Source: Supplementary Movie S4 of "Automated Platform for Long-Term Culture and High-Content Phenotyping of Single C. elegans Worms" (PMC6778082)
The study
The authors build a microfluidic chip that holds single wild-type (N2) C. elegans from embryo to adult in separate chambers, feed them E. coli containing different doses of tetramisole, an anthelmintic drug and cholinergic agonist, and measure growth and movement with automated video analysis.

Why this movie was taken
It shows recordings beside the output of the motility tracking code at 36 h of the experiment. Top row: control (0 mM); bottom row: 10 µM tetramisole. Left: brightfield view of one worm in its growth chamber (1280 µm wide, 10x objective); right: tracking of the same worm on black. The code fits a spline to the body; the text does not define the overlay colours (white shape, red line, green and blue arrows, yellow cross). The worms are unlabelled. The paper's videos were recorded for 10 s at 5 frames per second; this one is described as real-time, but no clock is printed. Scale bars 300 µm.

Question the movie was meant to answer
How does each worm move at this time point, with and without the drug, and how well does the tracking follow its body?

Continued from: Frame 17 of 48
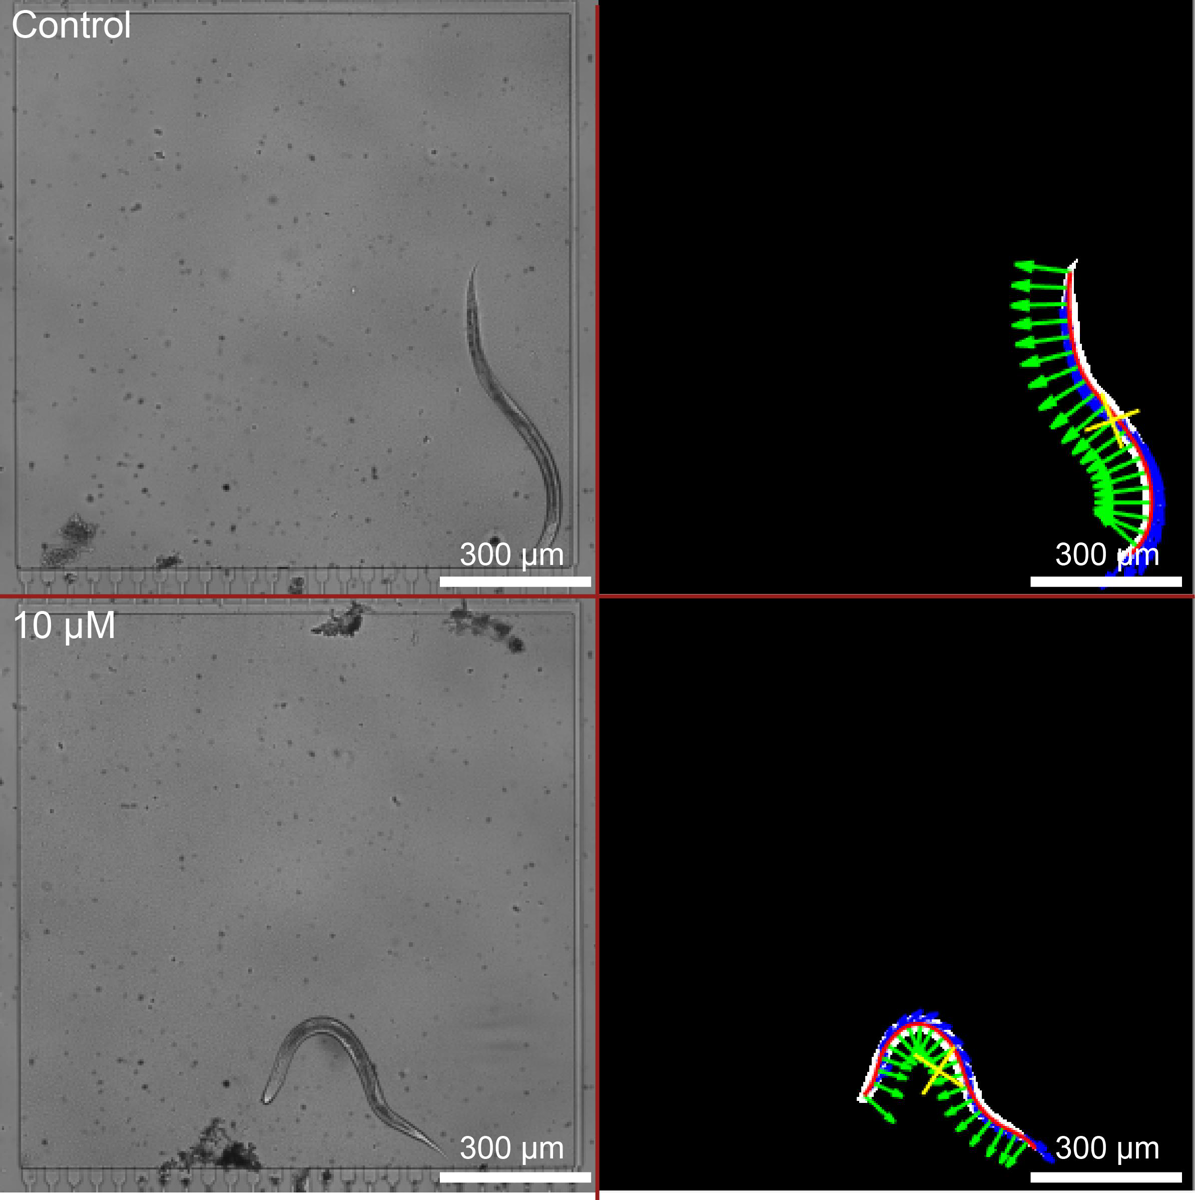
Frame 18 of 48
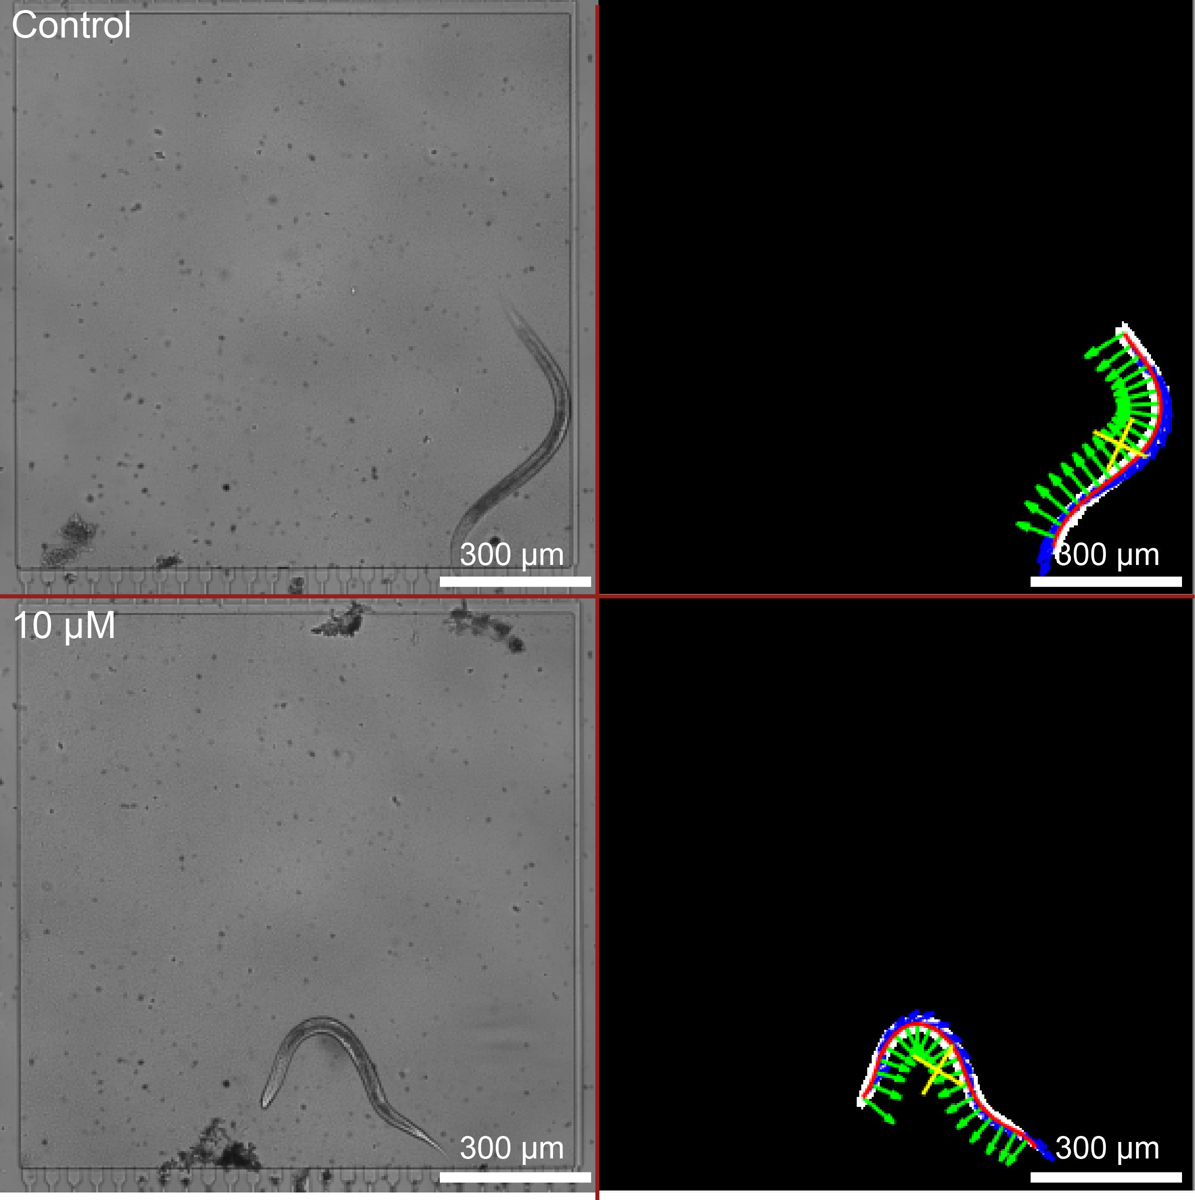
The control larva drives another half-cycle of swimming: the body-wall muscles near its head contract on the opposite side while the previous bend appears at mid-body. The head swings nearly 200 µm along the wall, the trunk bows deeply and the tail is pulled over about 100 µm. If this is the same bend seen near the head before, it has passed backward by about a third of the body in one frame, as a head-to-tail wave would; at this sampling, however, a half-cycle jump is direction-ambiguous. The bend is strong with the head still at the wall, so it weakens my suggestion that wall load was damping the rhythm.

The treated larva's head moves by under 10 µm, but its bends keep drifting: both edges of the arch and the posterior counter-bend each lie about 10 µm farther back along the body. Shifts of the same size and direction at three places favour a slow head-to-tail wave over relaxation of the head alone.

Tracking misses roughly 60 µm of the control's motion-blurred tail.

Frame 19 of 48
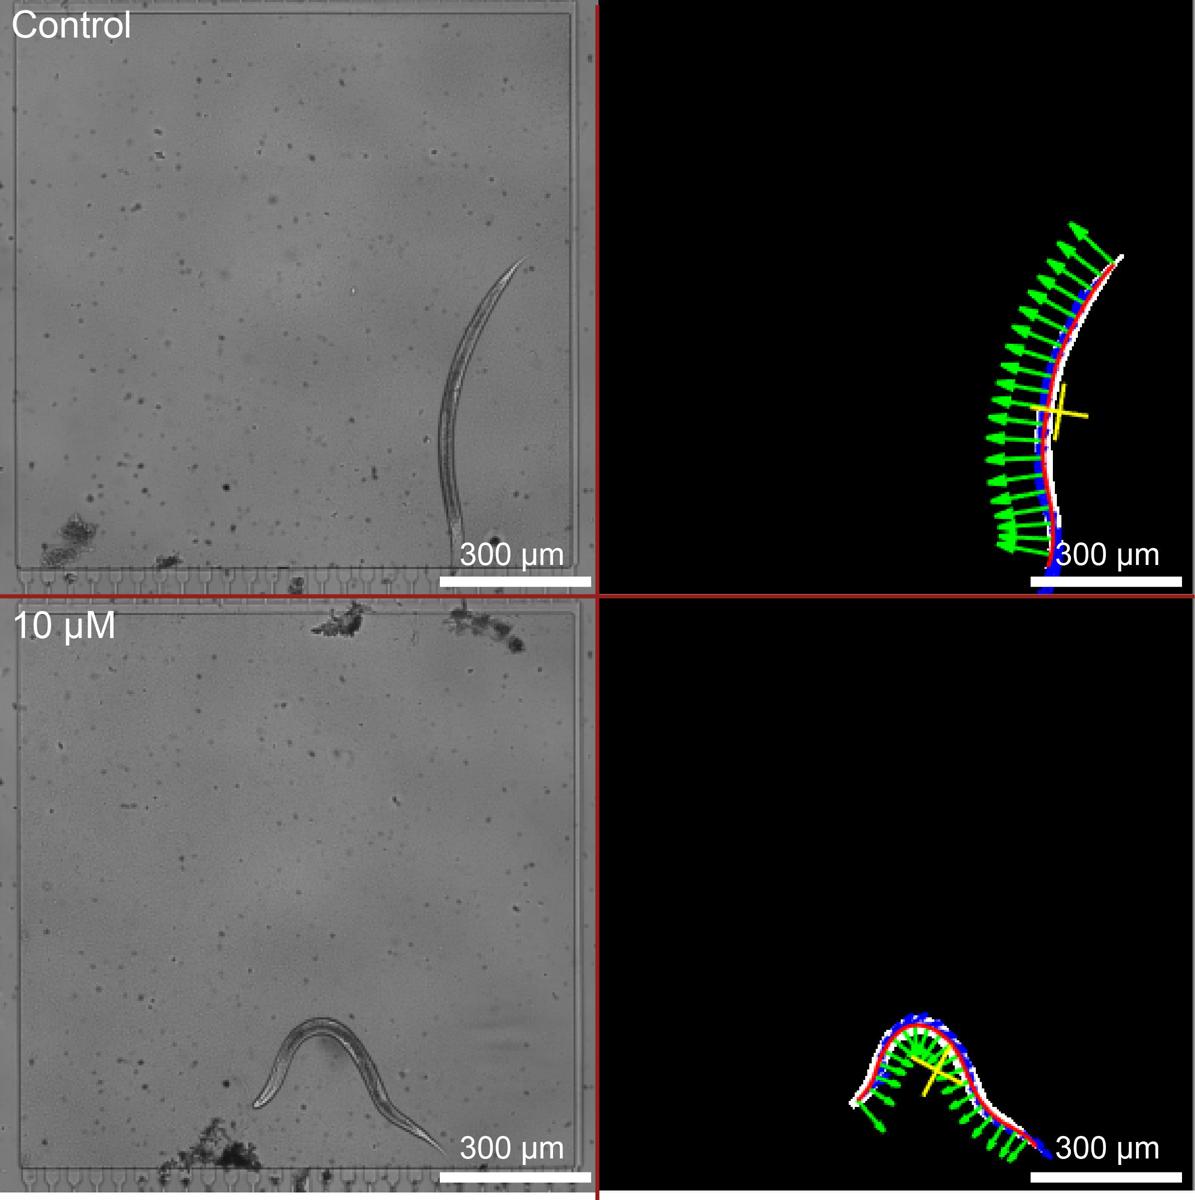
The control larva completes another half-cycle: the midbody muscles that were stretched are now shortened, so the trunk snaps about 200 µm away from the side wall. The deep S becomes one broad, shallow C, and the body extends so that its tail reaches farther from the head, which stays at the wall. The tail was blurred a frame ago and is now sharp, so it is probably near the turning point of its stroke. The shallower bend is likely a different phase of the beat rather than weaker muscle drive.

The treated larva's head tip moves outward by about 15 µm, giving a slight bend opposite to its anterior arch. Elastic recoil alone should only straighten the head, so the opposing head muscles are probably contracting. Behind it the whole arch has shifted another 10–15 µm tailward along the body and the posterior counter-bend has weakened. A new bend forming at the head while older ones move back is what a slow head-to-tail wave would produce.

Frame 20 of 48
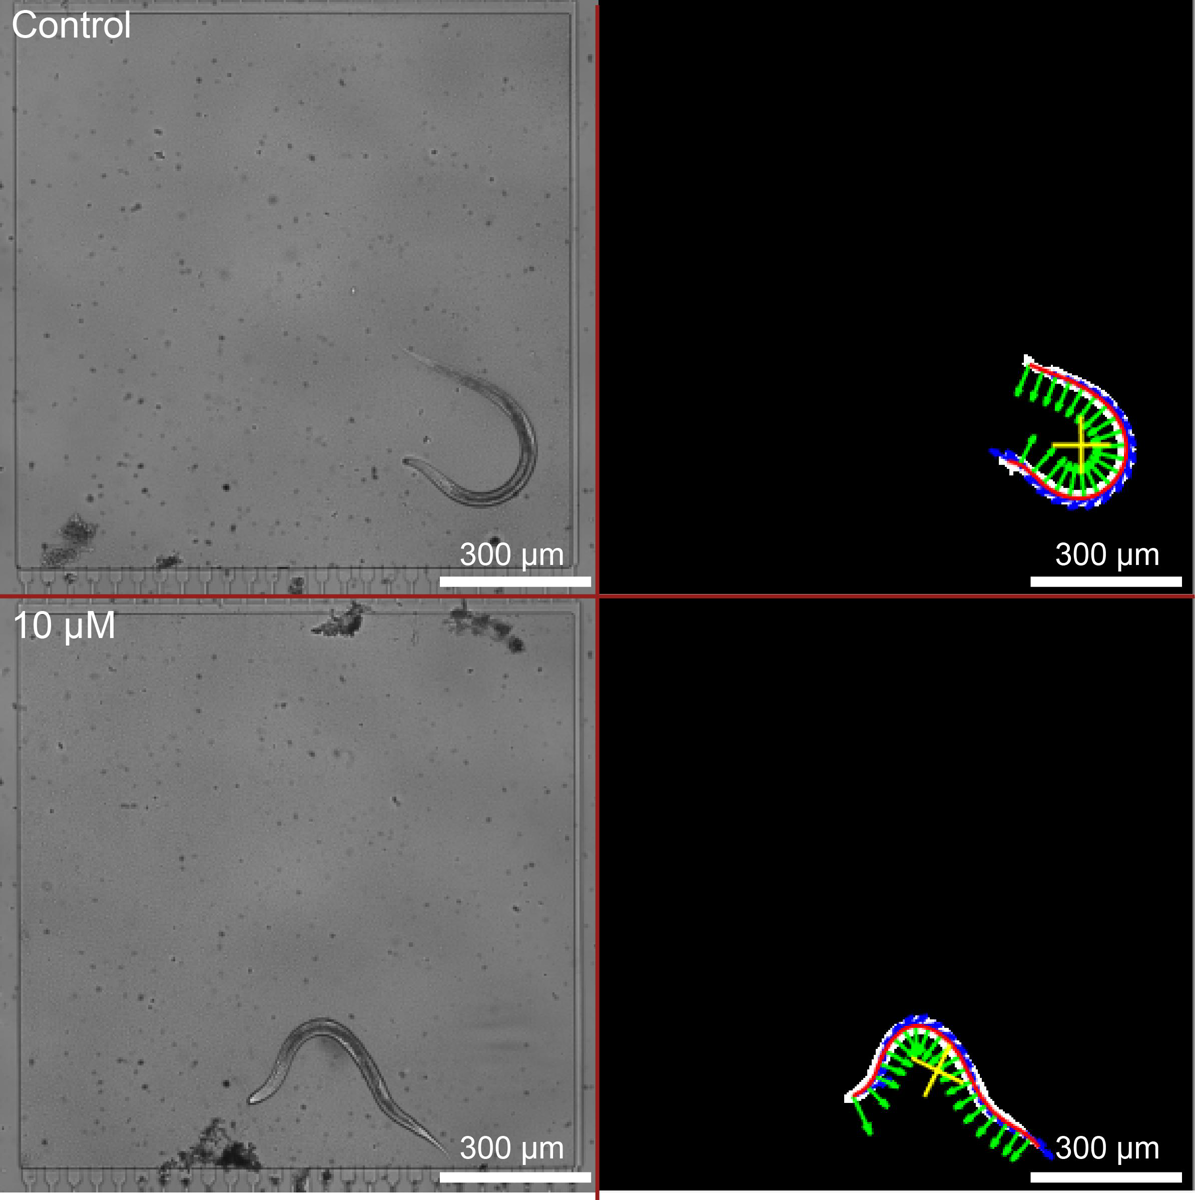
The control larva reverses its beat again: the body-wall muscles on the side that was stretched have shortened, folding the body from a shallow arc into a deep C facing the other way. Midbody swings roughly 180 µm and head and tail come from about 630 to 210 µm apart, so this strong bend supports reading the previous shallow shape as a phase of the beat, not weaker drive. The head pulls about 230 µm away from the wall, and its tip already curves slightly against the main bend, probably the next half-cycle starting in the head. The tail is blurred, so it is still sweeping. The spline follows even this tight fold but ends short of the faint tail tip.

The treated larva's head moves another 15 µm or so outward, strengthening its opposing bend. Movement in the same direction over two intervals fits active head muscle rather than a single twitch. The front edge of the arch again lies about 15 µm farther back while its rear edge holds, so the new bend is lengthening as it pushes the arch tailward.

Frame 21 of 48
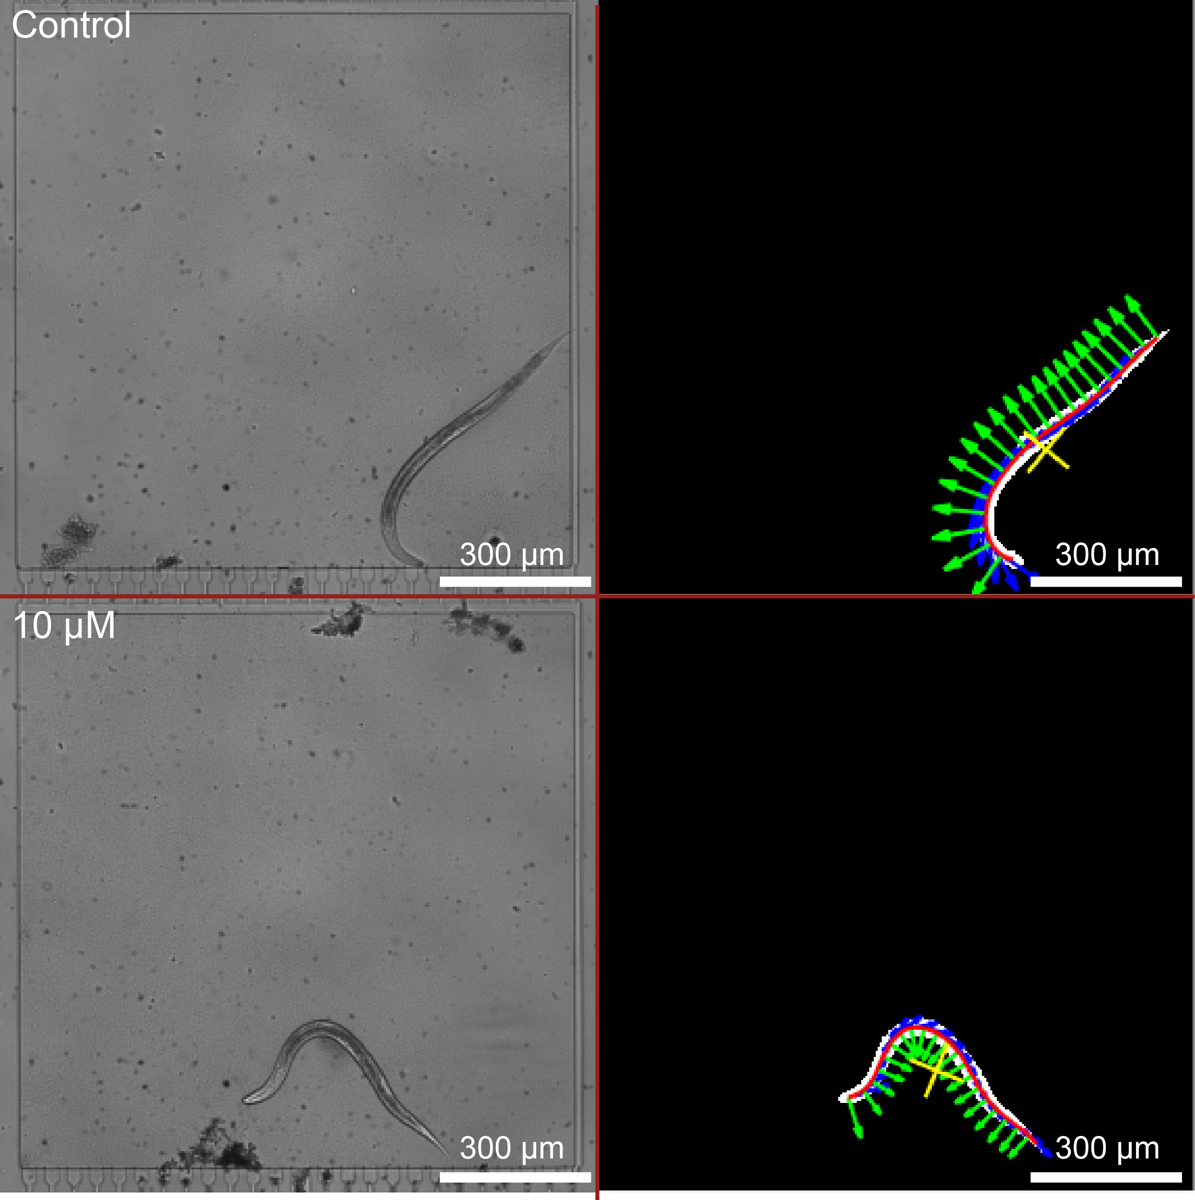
The control larva carries its beat into the next half-cycle. The slight counter-bend at its head tip a frame ago has become the main anterior bend, while only a trace of the old bend remains in the nearly straight posterior half. This sequence supports head-to-tail travel more directly than the earlier comparisons: the anterior muscles probably switched sides first, and the posterior ones are still completing the switch. Sampling near half a cycle per frame still prevents a measure of wave speed. As the fold opens, the head returns about 200 µm to the wall and the tail swings over 300 µm, so a vigorous stroke still yields little sustained progress.

The treated larva moves its head tip only about another 10 µm in the same direction, and its bends continue their slow tailward drift. The arch's rear edge lies about 60 µm farther back along the body than it did 2 s earlier, and the counter-bend near the tail has faded to less than a third of its earlier curvature. A wave is therefore crossing the trunk, far more slowly than the control's.

The control's tracking arrows stay on the same body side through the reversal, so head–tail assignment holds here.

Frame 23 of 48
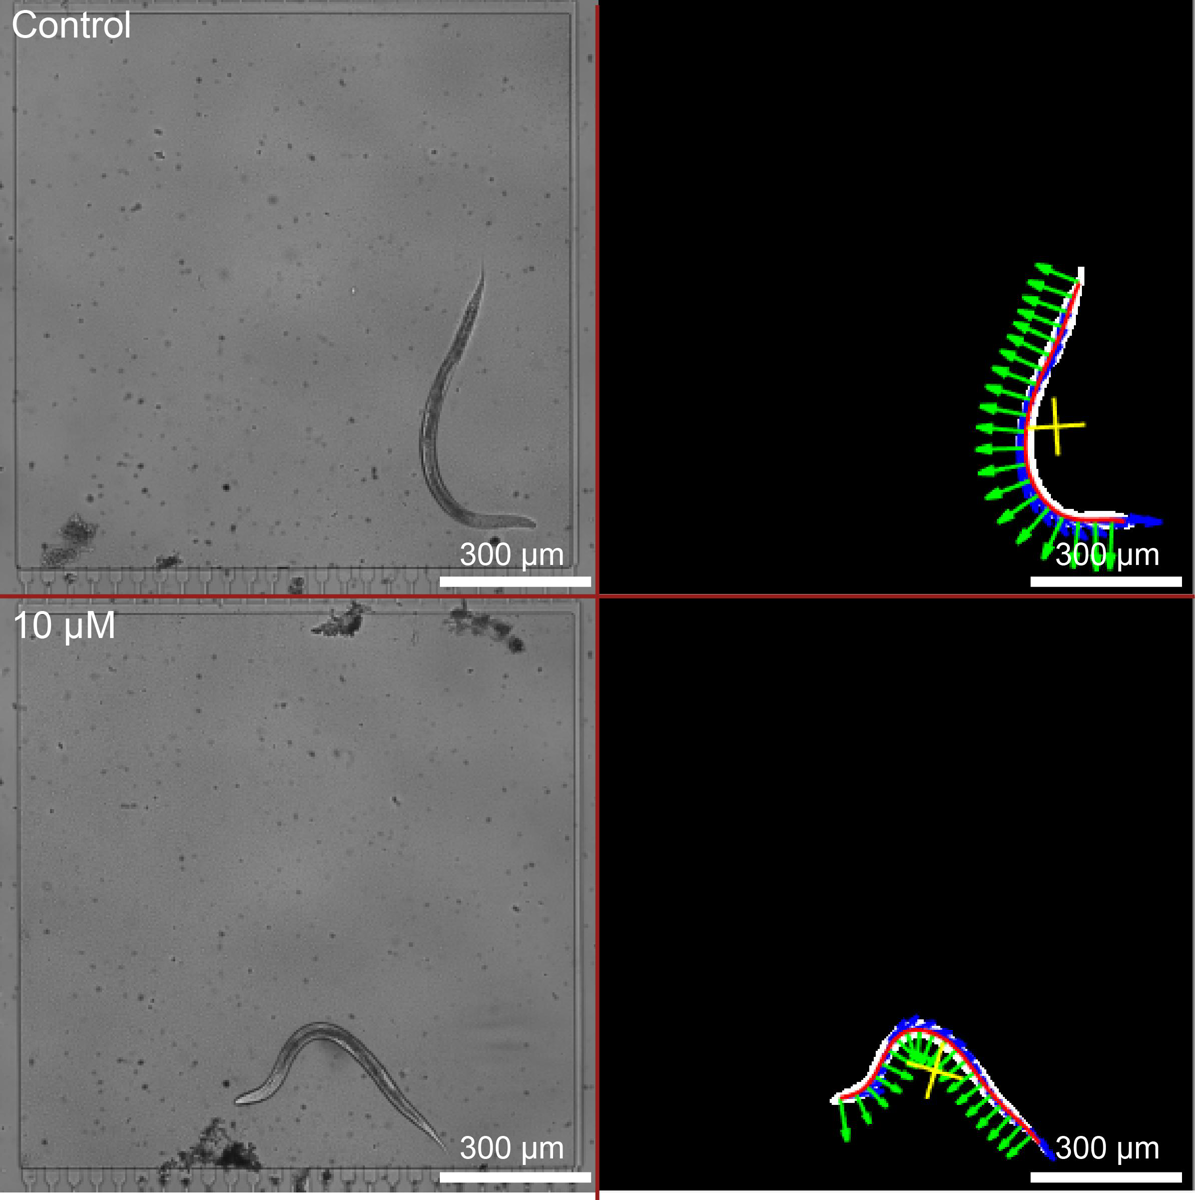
The control larva breaks its frame-by-frame alternation: the same side stays contracted across three samples, so "one half-cycle per frame" no longer describes its swimming. The anterior bend first spreads into a broad midbody C, as expected of a head-to-tail wave. The strongest curvature then sits in the anterior third again, with the posterior nearly straight. One bend travelling steadily backward cannot explain that order; the larva may be prolonging contraction on one side to turn, or it may have fitted an unseen reversal between samples. The tail still sweeps about 200 µm in the last step, so this is not a pause. The head leaves the wall by nearly 90 µm, while the body centre shifts only about 50 µm.

The treated larva extends its head another 15 µm or so outward, and the arch's rear edge moves about 20 µm farther back. The trunk behind it straightens as the posterior counter-bend runs out toward the tail. Trunk muscle is thus relaxing on one side and being recruited on the other in head-to-tail order, so tetramisole or a drowsy state may be slowing the wave but has not abolished it.

